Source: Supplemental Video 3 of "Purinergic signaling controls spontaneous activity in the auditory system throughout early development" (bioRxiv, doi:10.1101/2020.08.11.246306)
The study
The authors record and image cochleae and auditory midbrain of mice from late embryo to hearing onset, and test which signals are involved in activity that occurs without sound. One candidate is P2RY1, a receptor for extracellular nucleotides.

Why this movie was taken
It films an isolated middle section of cochlea from a P0 (newborn) Pax2-Cre;R26-lsl-GCaMP3 mouse, in which nearly all cochlear cells express the calcium sensor GCaMP3 (green, brighter when calcium rises). It is a single confocal view. Labels and dashed lines in the opening frame mark the inner hair cell and inner supporting cell bands. The tissue is superfused at 32-34 °C, first without drug, then with the P2RY1 antagonist MRS2500 (1 µM); "+MRS2500" appears at top left in the last frame. Acquisition was 2 frames per second; the movie's frame interval is not stated. The last frame reads 300 s; whether the clock restarts with the drug is unsure. No scale bar is visible in the frames supplied.

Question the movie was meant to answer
What calcium activity do inner supporting cells and inner hair cells show at birth, and does it differ when P2RY1 is blocked?

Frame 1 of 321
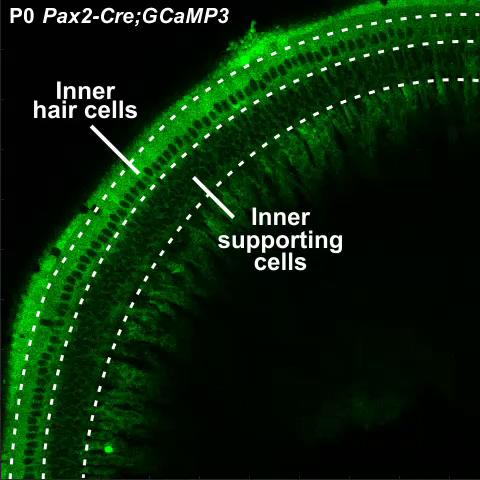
This newborn cochlea cannot yet respond to sound, but its sensory epithelium may already generate its own activity. Inner hair cells form a single curved row, where dark ovals, probably their nuclei excluding GCaMP3 or weakly fluorescent cell bodies, lie in brighter cytoplasm and surrounding cells. On their medial side, inner supporting cells of Kölliker's organ form a dim, finely outlined mosaic. The bright lateral tissue probably includes the outer hair cells and their supporting cells.

In somewhat older prehearing cochleae, supporting cells release ATP, and P2RY1 couples through Gq to calcium release from internal stores. Calcium opens TMEM16A chloride channels; chloride leaves, potassium follows, and the extracellular potassium depolarizes nearby hair cells, which release glutamate onto spiral ganglion neurons. MRS2500 will test whether supporting cells at birth already depend on P2RY1, and whether hair cell calcium follows.

At this moment Kölliker's organ looks quiet: no patch of neighbouring supporting cells stands out with raised calcium, and no group of hair cells clearly lights up. Steady brightness differences may reflect reporter level, cell packing or focal depth rather than calcium. One intensely bright, rounded cell medial to the supporting band could be active or damaged; only later frames can tell.

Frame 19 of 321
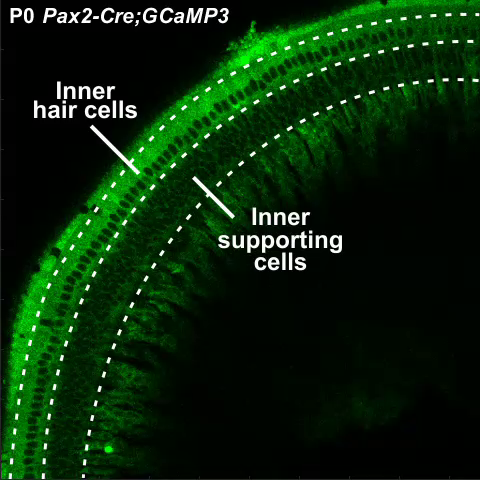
Neither the supporting cells of Kölliker's organ nor the inner hair cells change their GCaMP3 signal between these frames: no patch of supporting cells brightens and no hair cells light up beside one. This is only weak evidence that the epithelium is resting. Even the fine grain of the tissue looks almost the same, so the labelled opening is probably one image held for the viewer, and little or no time may have passed for the cells.

The baseline rate of calcium events at birth therefore remains unknown, as does whether the very bright rounded cell medial to the supporting band is active or damaged, since its steady brightness here cannot separate the two.

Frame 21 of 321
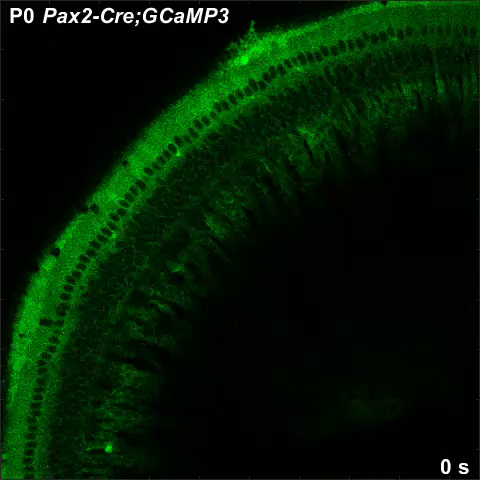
Recording time starts only now, at 0 s, so the labelled opening told us nothing about how often these cells are active. At this first timed moment Kölliker's organ shows no coordinated calcium event: its supporting cells remain a dim mosaic, and no run of neighbouring inner hair cells brightens.

The one candidate for local activity is a small bright spot hugging the medial edge of a single inner hair cell, about midway along the row, while a similar spot farther along looks weaker than before. These may be brief calcium rises in a hair cell's cytoplasm or in the thin supporting cells that wrap it, since the two touch too closely here to separate. However, the dashed line covered part of this border earlier and the image grain has changed, so a real rise is not established. The very bright rounded cell medial to the band stays bright, which still fits either sustained activity or damage.

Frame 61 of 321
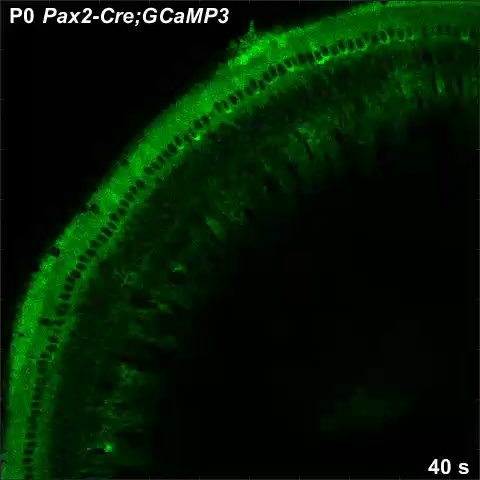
The newborn epithelium is already spontaneously active, in small local bursts rather than as a whole. Apart from a few supporting cells that brighten briefly at 4 s, and some single hair cell spots, it stays nearly quiet until about 27 s. Three groups of supporting cells then fire at separate sites, peaking near 29, 30 and 39 s. Each covers only about four to six hair cell widths of Kölliker's organ and lasts a few seconds.

The first group lies beside the hair cells and includes some cells lateral to them. The second drifts a little along the row, and by 32-33 s GCaMP3 signal also rises at medial edges of hair cells on both sides of it. The third lies farther toward the medial border, yet bright rims appear around dark ovals along a longer run of hair cells at the same time. This pairing fits supporting cells releasing ATP and potassium that depolarizes hair cells, opening their calcium channels, although each pair rises too nearly together to show which came first, and the rims could include the supporting cells wrapping each hair cell. At least one hair cell is already bright by 26 s with no patch beside it, so some hair cells may also fire on their own. The fading mosaic elsewhere is compression.

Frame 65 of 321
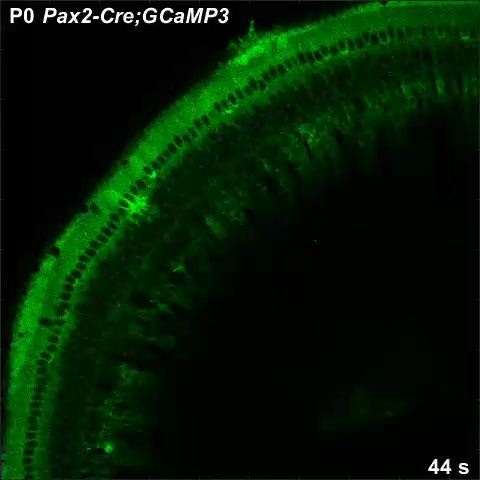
A small group of supporting cells beside the inner hair cells has just fired a calcium burst, the clearest event so far. At 43 s this stretch was at rest; by 44 s GCaMP3 signal fans from between three or four hair cells into the neighbouring edge of Kölliker's organ, with finger-like outlines that fit supporting cells rather than hair cells alone. So synchronous a rise across neighbours suggests one released pulse of ATP acting on all of them, probably through P2RY1 and store release, although gap junctions could also share the signal. The hair cell ovals stay dark, and their bright rims may belong to the supporting cells wrapping them, so a hair cell response is not yet shown.

A spot at the medial edge of a hair cell a few cells away appeared about 3 s earlier and persists, with no visible wave linking it to the burst. Meanwhile the distant run has mostly faded within a few seconds, showing that these rises are brief and local.

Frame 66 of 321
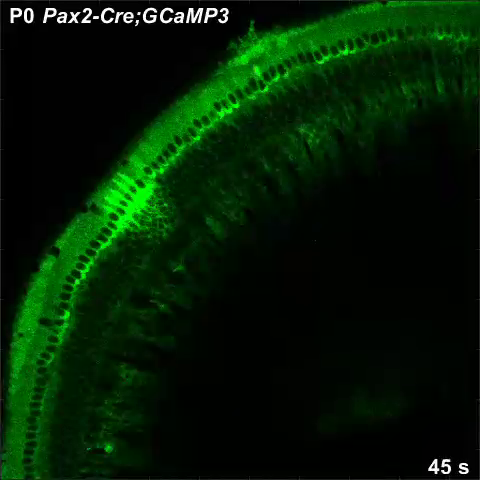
The burst has grown within a second into a coordinated event, and inner hair cells probably now take part. In Kölliker's organ, raised calcium has spread medially over a honeycomb of neighbouring supporting cells, as expected if released ATP recruits them. It has also reached laterally as radial stripes between and beyond the hair cells, which could be their own cytoplasm or adjacent supporting cells, possibly pillar cells.

GCaMP3 signal also rises at the medial edges of many hair cells far along the row in both directions, where no supporting cell patch lights up, and the distant run that had faded is bright again. Cell-by-cell beads beside still-dark ovals fit basal hair cell cytoplasm around nuclei, though phalangeal cells remain possible. This reach seems too fast for a diffusing ATP or calcium wave; potassium elevation or electrical spread through coupled supporting cells might depolarize the hair cells. The burst began before this wide response, which supports supporting cells as the trigger but does not prove it.

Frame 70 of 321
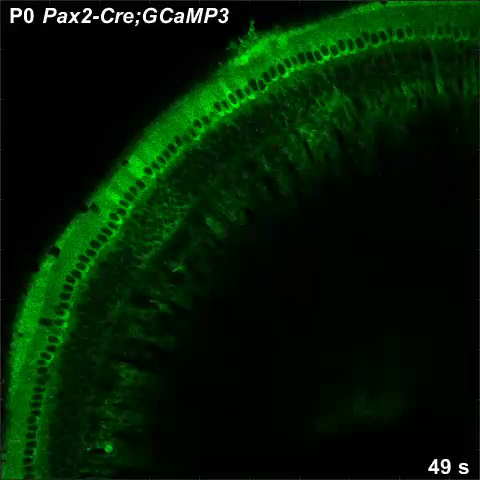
The supporting cell burst crossed the whole width of Kölliker's organ within about two seconds and is now ending from the hair cell row outward. From 44 s, when calcium was highest near the row, GCaMP3 signal reached its full extent at 46 s, about ten hair cell widths long and out to the medial border. The patch does not grow after that. Cells nearest the row dim first and those near the medial border last, so by 49 s only a faint medial mesh remains. The quick outward spread fits ATP diffusing or being re-released and acting on each cell's receptors, although gap junctions could contribute. The order of recovery probably reflects how long each cell stays stimulated and how fast it pumps calcium back into stores, more than a front still travelling.

The bright rims along the hair cell row also fade by 49 s, far from the burst as well as beside it, consistent with a shared, transient depolarization. Some lateral cells next to the burst recover more slowly. From 47 s another, weaker honeycomb rises farther along Kölliker's organ, well over ten hair cells from the first patch, with quiet supporting cells between. It is probably a separate small event.

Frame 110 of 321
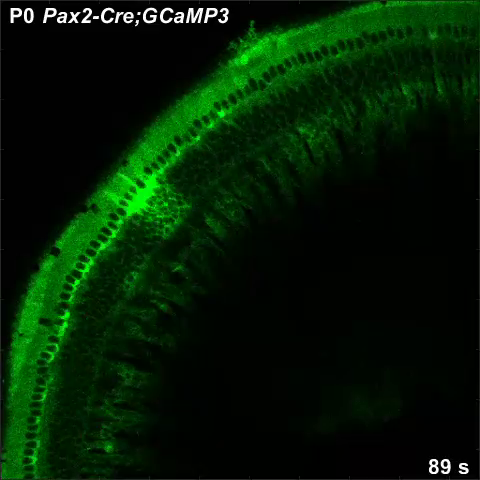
The epithelium returned to rest and then fired events of very different size, and the larger one engaged far more hair cells. By 56 s the wave, the bright hair cell rims and the slower lateral signal had gone, and Kölliker's organ stays quiet until 76 s. A compact group of supporting cells, about three hair cell widths long, then lights against the row with little medial spread. As it fades, a second tiny group brightens near by at 79-80 s, and rims appear on single hair cells and short runs on both sides, so even small events are accompanied by some scattered hair cell calcium. By 83 s this has largely faded.

At 88 s a few supporting cells within Kölliker's organ, slightly medial to the row, begin to brighten in the stretch that fired about 45 s earlier, while rims on hair cells well over ten cells away on one side already rise faintly. By 89 s a large honeycomb fills that stretch, with stripes passing laterally. Re-firing there shows recovery, probably through store refilling, and hints at a favoured release site, though two events prove little. The early distant rims suggest that potassium or electrical coupling reaches hair cells as fast as the visible patch grows, or that part of the source lies outside the focal plane; wrapping phalangeal cells could contribute. A faint separate supporting cell cluster farther along may be independent.

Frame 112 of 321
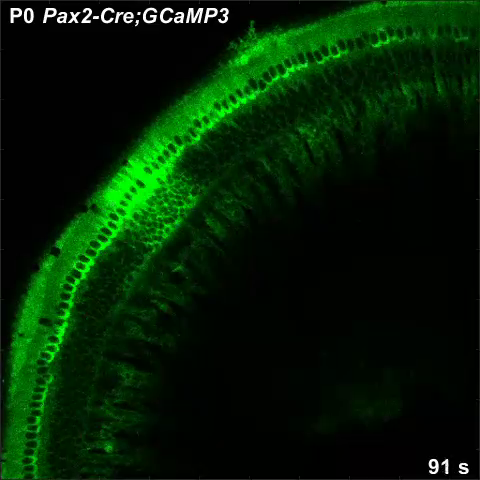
The supporting cell burst is still growing, and the inner hair cells are being recruited outward along the row, well beyond the active patch. In Kölliker's organ the GCaMP3 honeycomb brightens, fills out toward the medial border and lengthens somewhat, yet remains confined to the same stretch. Laterally, the stripes thicken within a second into a bright block, so cells beyond the hair cells, probably supporting cells and perhaps outer hair cells, join too.

The hair cells' medial edges brighten progressively: the side that was mostly dim at 89 s lights over many cells by 90 s and almost to the end of the visible row by 91 s. The one-sidedness noted earlier was therefore largely a difference in timing. Recruitment of dozens of cells in two seconds outpaces the medial wave, which favours potassium buildup or electrical spread over diffusing ATP. Without a matching patch beside the distant cells, the rims are probably hair cell cytoplasm, though phalangeal cells are not excluded.

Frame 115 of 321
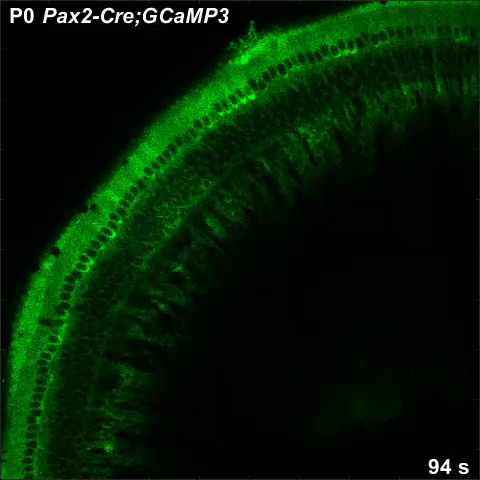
The event is now shutting down, and its cell groups recover in a set order. Supporting cells next to the inner hair cells lose their calcium signal first, within about a second of the 91 s peak, and two seconds after it they keep only about a quarter of their rise. The honeycomb nearer the medial border of Kölliker's organ then still keeps more than half, and is only a faint mesh by 94 s. This repeats the earlier burst's order, with pumps refilling stores and enzymes degrading ATP. The lateral block breaks into patches and declines at a pace between the two, at about half its rise by 93 s. Those cells also joined about a second later than the supporting cells beside the row, so their lag may simply follow from a later start rather than from slower calcium clearance.

The hair cell rims, still nearly continuous at 92 s, dim by 93 s and by 94 s survive only in scattered cells and short runs, several well away from the burst, while rims beside its centre are already weak. Shared depolarization is probably subsiding as potassium is cleared, leaving neighbouring hair cells to repolarize individually or fire on their own. That patchiness fits hair cells better than a supporting cell sheet, without excluding phalangeal cells.

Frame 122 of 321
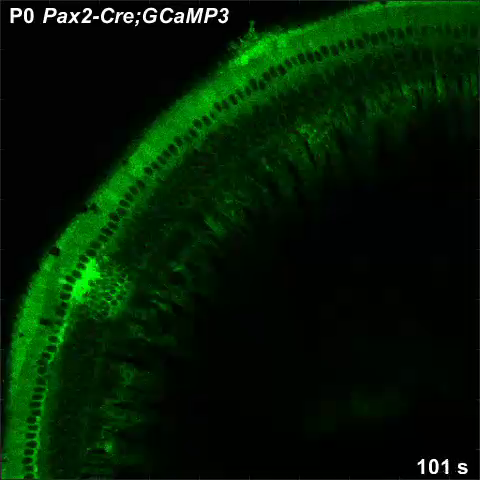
The epithelium settles and then fires from a new place, so the large bursts at birth do not all come from one favoured site. The last hair cell rims and the fading medial mesh are nearly gone by 96 s, and sampled moments stay quiet through 100 s. By 101 s a separate stretch of Kölliker's organ, at rest a second earlier, has fired: GCaMP3 signal is densest in cells against the inner hair cells, probably border and phalangeal cells, with a honeycomb of supporting cells several widths medially. This fits a large ATP pulse, strongest near the row, though gap junctions could help recruit cells so quickly.

Inner hair cell medial edges brighten far along one side without a supporting cell patch, again fitting potassium-driven depolarization. The other side remains dim, which may reflect slower recruitment, or line-by-line scanning that caught it before the burst. Lateral cells show little rise yet.

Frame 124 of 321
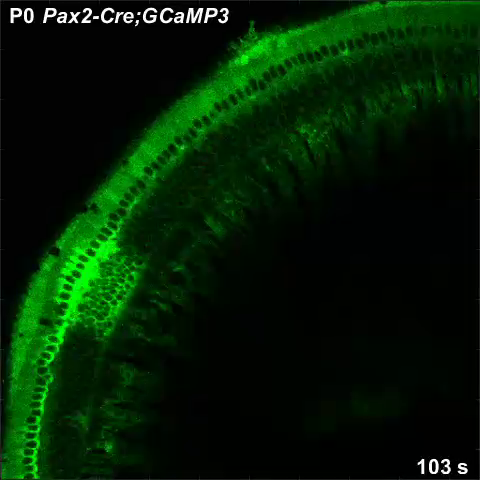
The new supporting cell burst reaches its full width, and the inner hair cells respond unevenly to either side of it. By 102 s the supporting cells against the hair cell row have joined into a longer bright band, and the lateral cells quiet at 101 s now take part, with stripes of GCaMP3 signal passing between the hair cells and just beyond. The honeycomb in Kölliker's organ expands quickly at first, then by 103 s lengthens along a sharp medial edge, brightest there. A limit in ATP receptors or cell coupling probably stops it.

On one side, hair cell rims brighten over about fifteen cells beyond the patch, almost to the end of the visible row. On the other, they light for only several cells, plus a few isolated spots. Because this persists for two seconds, scan timing cannot explain it; potassium may spread unequally, or the hair cells may differ in excitability. Hair cell cytoplasm remains likelier than phalangeal cells far from the patch.

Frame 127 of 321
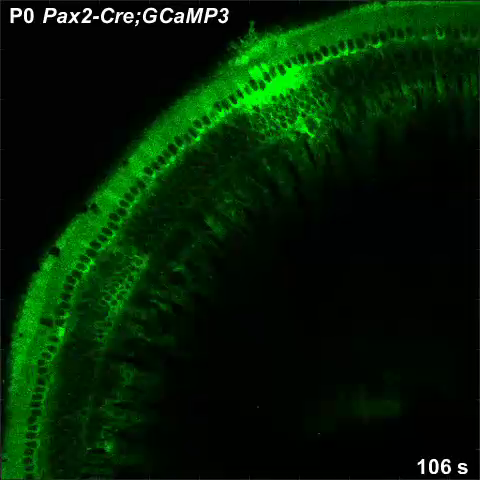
One supporting cell burst is ending as another begins in a distant part of Kölliker's organ. In the first, calcium falls quickest against the inner hair cells; by 106 s mainly a medial honeycomb remains, repeating the recovery order of earlier bursts. The long run of hair cell rims dims over the same seconds, with a few bright spots left.

By 105 s the second group has fired. A second later, GCaMP3 signal forms an intense band beside the hair cells, with a honeycomb medially and a lateral patch. Kölliker's organ between the two sites stays dark, so a travelling calcium wave is unlikely to have triggered it; separate ATP release is more likely, though hidden coupling remains possible.

Hair cell rims now brighten on both sides of the new burst, including cells that stayed dim during the first. Poor excitability therefore explains their earlier silence less well than limited potassium spread, though these rims could still include phalangeal cells.

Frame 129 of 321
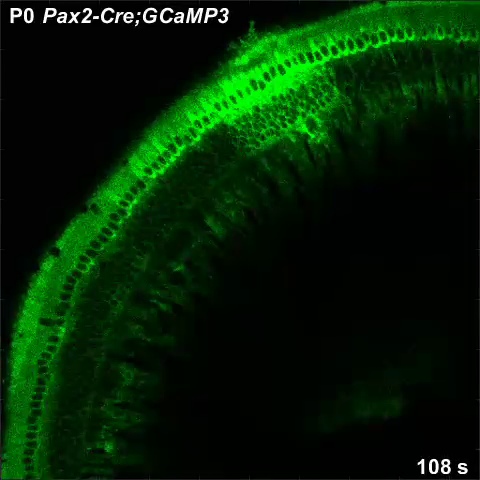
The second burst reaches a broad peak by 108 s, with calcium spreading much farther along the hair cell row than across Kölliker's organ. The supporting cell honeycomb fills in and gains a few cell widths at both ends, only slightly more toward the first site, until it spans about sixteen hair cells. The band beside the hair cells lengthens both ways too, then begins to dim at the end away from the first site. Lateral cells advance faster: their small patch becomes a long block in a second, and another group brightens farther along, where Kölliker's organ stays dark. ATP or potassium reaching these cells, or coupling among lateral supporting cells, could explain this.

Inner hair cell rims extend in both directions, and on the side away from the first site they change from medial crescents to nearly complete rings around dark ovals. That fits calcium filling cytoplasm around nuclei during prolonged depolarization, although phalangeal cells also surround hair cells. Meanwhile the first honeycomb has almost disappeared, so recovery there proceeds despite the new burst.

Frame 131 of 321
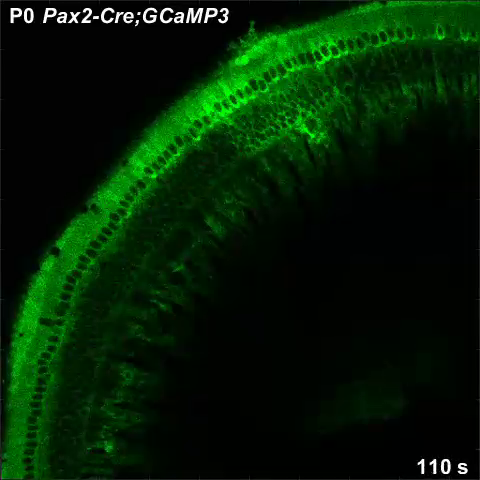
The second burst is now shutting down, and its supporting cells again recover from the hair cell row outward. By 109 s GCaMP3 signal beside the inner hair cells has fallen most on the side away from the first site, leaving the end toward that site brightest. A second later that end has mostly faded too. The honeycomb in Kölliker's organ thins to a mesh, strongest toward its medial border, where about two thirds of the rise remains at 110 s against a third beside the row. Row and border had joined within about a second of each other, so a later start alone does not explain this order; earlier ATP clearance or faster calcium reuptake near the hair cells may contribute.

Lateral cells still glow as a broad strip, behind the cells beside the row but fading sooner than the medial border. Hair cell rims dim in both directions, but a short run of neighbours just beyond the honeycomb keeps nearly complete rings, and an isolated cell farther along stays bright. This uneven decay suggests hair cells repolarize or clear calcium individually once potassium falls, though wrapping phalangeal cells could contribute.

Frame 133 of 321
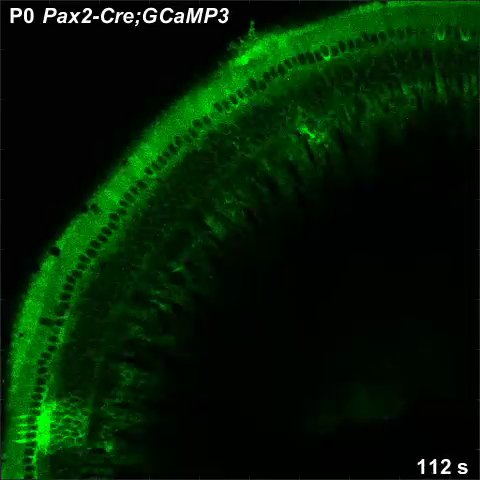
A third supporting cell group fires as the second burst ends, and its growth shows the order of recruitment well. At 110 s this stretch of Kölliker's organ, well away from the fading burst, was quiet. By 111 s GCaMP3 signal forms a compact patch against a few inner hair cells, with a faint honeycomb already reaching several cells medially. A second later the patch is a saturated band a few times longer, the honeycomb fills out, and separate stripes pass laterally between the hair cells. These stripes probably mark supporting cell processes, perhaps pillar cells. The pattern fits ATP release strongest beside the row, with gap junctions possibly speeding recruitment.

Hair cell medial edges brighten only modestly and near the burst so far, so the wider response may lag again.

At the old site the honeycomb has almost gone and most rims are dark, but two hair cells far along the row keep bright medial cups. With no supporting cell patch beside them, they may be firing on their own.

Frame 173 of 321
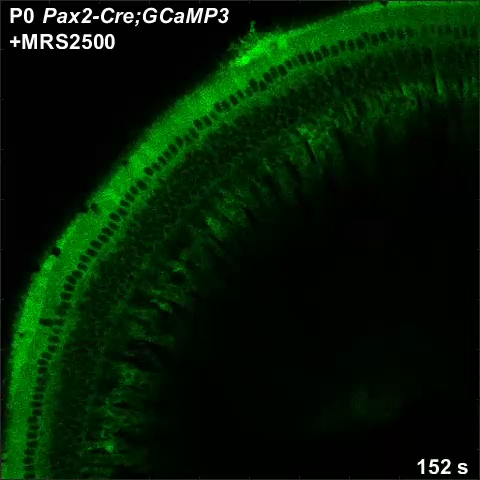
The supporting cells of Kölliker's organ go from a full burst to tiny local events and then to silence as MRS2500 is applied, as expected if a P2RY1 antagonist washes in and blocks recruitment. The third burst reaches its full extent, about ten hair cells, at 113 s, when the drug label appears, and then fades through 116-117 s without a break. It runs the same few-second course as earlier bursts, so its end is not a drug effect. Its hair cell response stays mostly beside the patch.

Five small groups of supporting cells then brighten at different sites, at about 118, 123, 126, 131 and 136 s. Each spans only two or three hair cell widths, lasts two or three seconds and is not followed by a long run of hair cell rims. After 137 s no honeycomb, lateral stripes or long hair cell run appears up to 152 s; one hair cell near the end of the row lights alone at 142-144 s. Small events also occurred before the drug, but ones that never grow fit ATP release continuing while fewer receptors are free to relay it. In older prehearing cochleae this block took minutes to become nearly complete [PMC7015667].

The epithelium keeps its form and resting GCaMP3 signal, arguing against gross damage or a focus shift. The very bright rounded cell medial to the band has been dimming steadily since long before the drug, so its change says nothing about P2RY1.

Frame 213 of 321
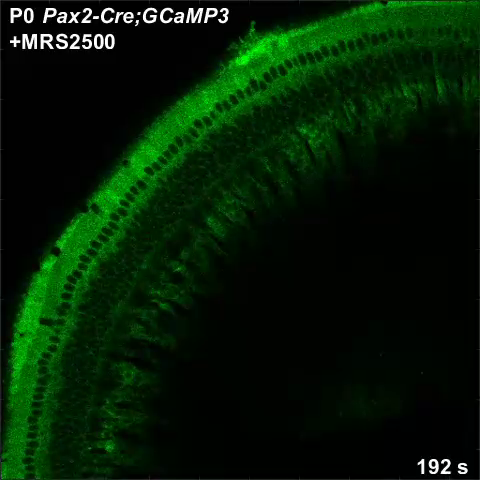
P2RY1 block keeps Kölliker's organ silent, yet single cells in the hair cell row can still raise calcium, so coordinated bursts and isolated events probably have different requirements. From 152 to 192 s no supporting cell honeycomb, lateral stripes or long run of hair cell rims appears. At 172-175 s, however, GCaMP3 signal forms a bright cup at the medial edge of one inner hair cell, and weaker spots light on one or two others several cells away, while the cells between and the adjacent supporting cells stay at rest; by 179 s they have nearly gone. Another hair cell brightens at 185-189 s, and one near the end of the row at 189-191 s.

The cups resemble those seen before the drug, which revives the idea that some hair cells fire on their own. Immature inner hair cells are known to generate calcium spikes intrinsically, even without ATP-dependent signalling from supporting cells [PMC5242392], but ATP acting on P2X channels, or a calcium rise in one wrapping phalangeal cell, could look the same. Their brevity and lack of spread fit the loss of supporting cell potassium release that would recruit neighbours.

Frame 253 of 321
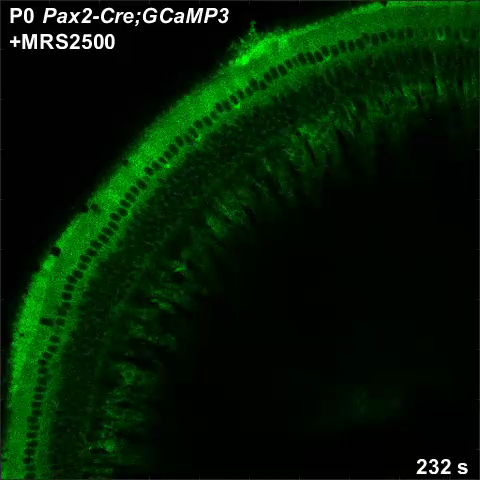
Inner hair cells now raise calcium more often but still one or a few at a time, while the supporting cells of Kölliker's organ stay silent under P2RY1 block. After a quiet stretch, one hair cell keeps a bright medial cup from 201 to 204 s, with weaker spots on two others far along the row. At 216-219 s GCaMP3 signal lights three separated hair cells in one stretch and another near the row's end, at 225 s mainly one, and from 228 to 232 s several scattered along the row. The cell lit at 225 s stays raised through 232 s, so these are events of a few seconds, longer than one calcium spike and probably spike bursts. Quiet neighbours lie between most active cells, and no honeycomb or lateral stripes appear.

Only one to three cells lit in each 20 s from 140 to 220 s; the rate is several times higher after that. This strengthens the case that P2RY1 is needed for coordination but not for hair cell firing itself. In older prehearing cochleae, P2RY1 block narrows extracellular spaces, lets potassium accumulate and gradually raises uncoordinated hair cell calcium [PMC7015667], and the delayed rise here fits that. Intrinsic spiking needing no such buildup, or calcium in single phalangeal cells, remains possible.

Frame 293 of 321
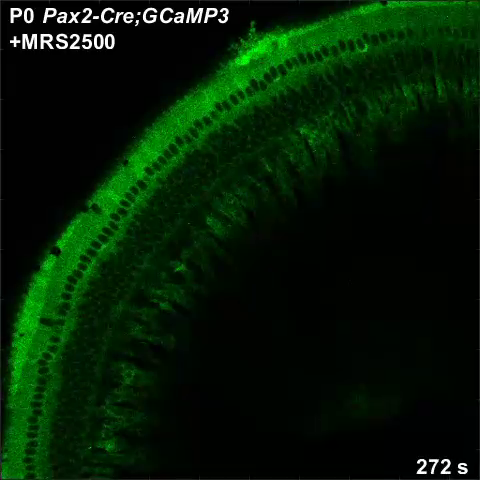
Inner hair cells keep raising calcium singly or in small clusters under P2RY1 block, and no supporting cell burst returns to Kölliker's organ. Two cells that were bright at 232 s still show medial cups at 239 s, when others light well away from them; by 245 s nearly all have faded. At 252-254 s two cells farther along the row light with dark neighbours between them, together with two others elsewhere, and one is still or again bright at 259 s. At 262-270 s a few close cells near the end of the row are active together, and a different cell nearby is bright until 273 s. Activity therefore recurs in the same cells and stretches without recruiting long runs, as expected if each reaches threshold largely on its own. Its rate, about ten cell events in each 20 s, holds roughly steady at several times that of the first minute and a half of drug. That plateau fits raised local potassium that has stopped climbing, although potassium was not measured.

At 241-245 s a small spot near the medial border of Kölliker's organ also brightens without spreading and is gone by 252 s; similar spots appeared there earlier under the drug. Single cells there may still raise calcium without P2RY1, but cannot trigger a wave.

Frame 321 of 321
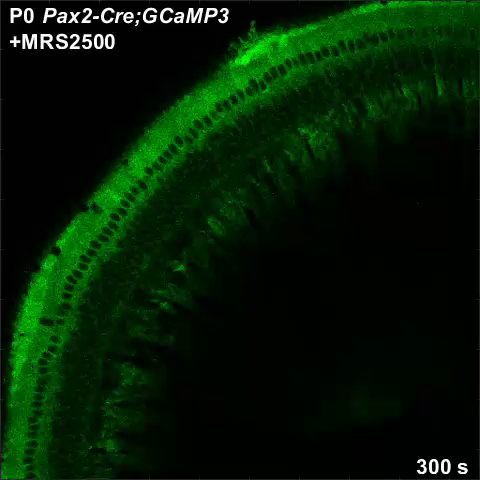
Inner hair cells go on raising calcium singly or in small, scattered groups under P2RY1 block, while the supporting cells of Kölliker's organ stay silent to the end. At 273 s three or four separated hair cells are bright, and at 277 s two widely separated ones. One of these remains bright to 281 s and a near neighbour follows at 282-284 s, when weaker spots light on several cells elsewhere without joining into a continuous run. A few persist or appear at 286-291 s, including one near the end of the row that stays raised for several seconds, and by 295-300 s the row is almost quiet. The rate stays about as high as in the preceding minute.

From 138 to 300 s in MRS2500, no honeycomb, lateral stripes or long hair cell run appears. At birth, P2RY1 is therefore probably needed for supporting cell bursts and the synchronous hair cell calcium they evoke. Residual hair cell events may be intrinsic spikes, perhaps helped by potassium accumulating under the block, although phalangeal cells remain possible. Without washout or a vehicle control here, tissue rundown cannot be excluded, but frequent hair cell events argue against general loss of viability.

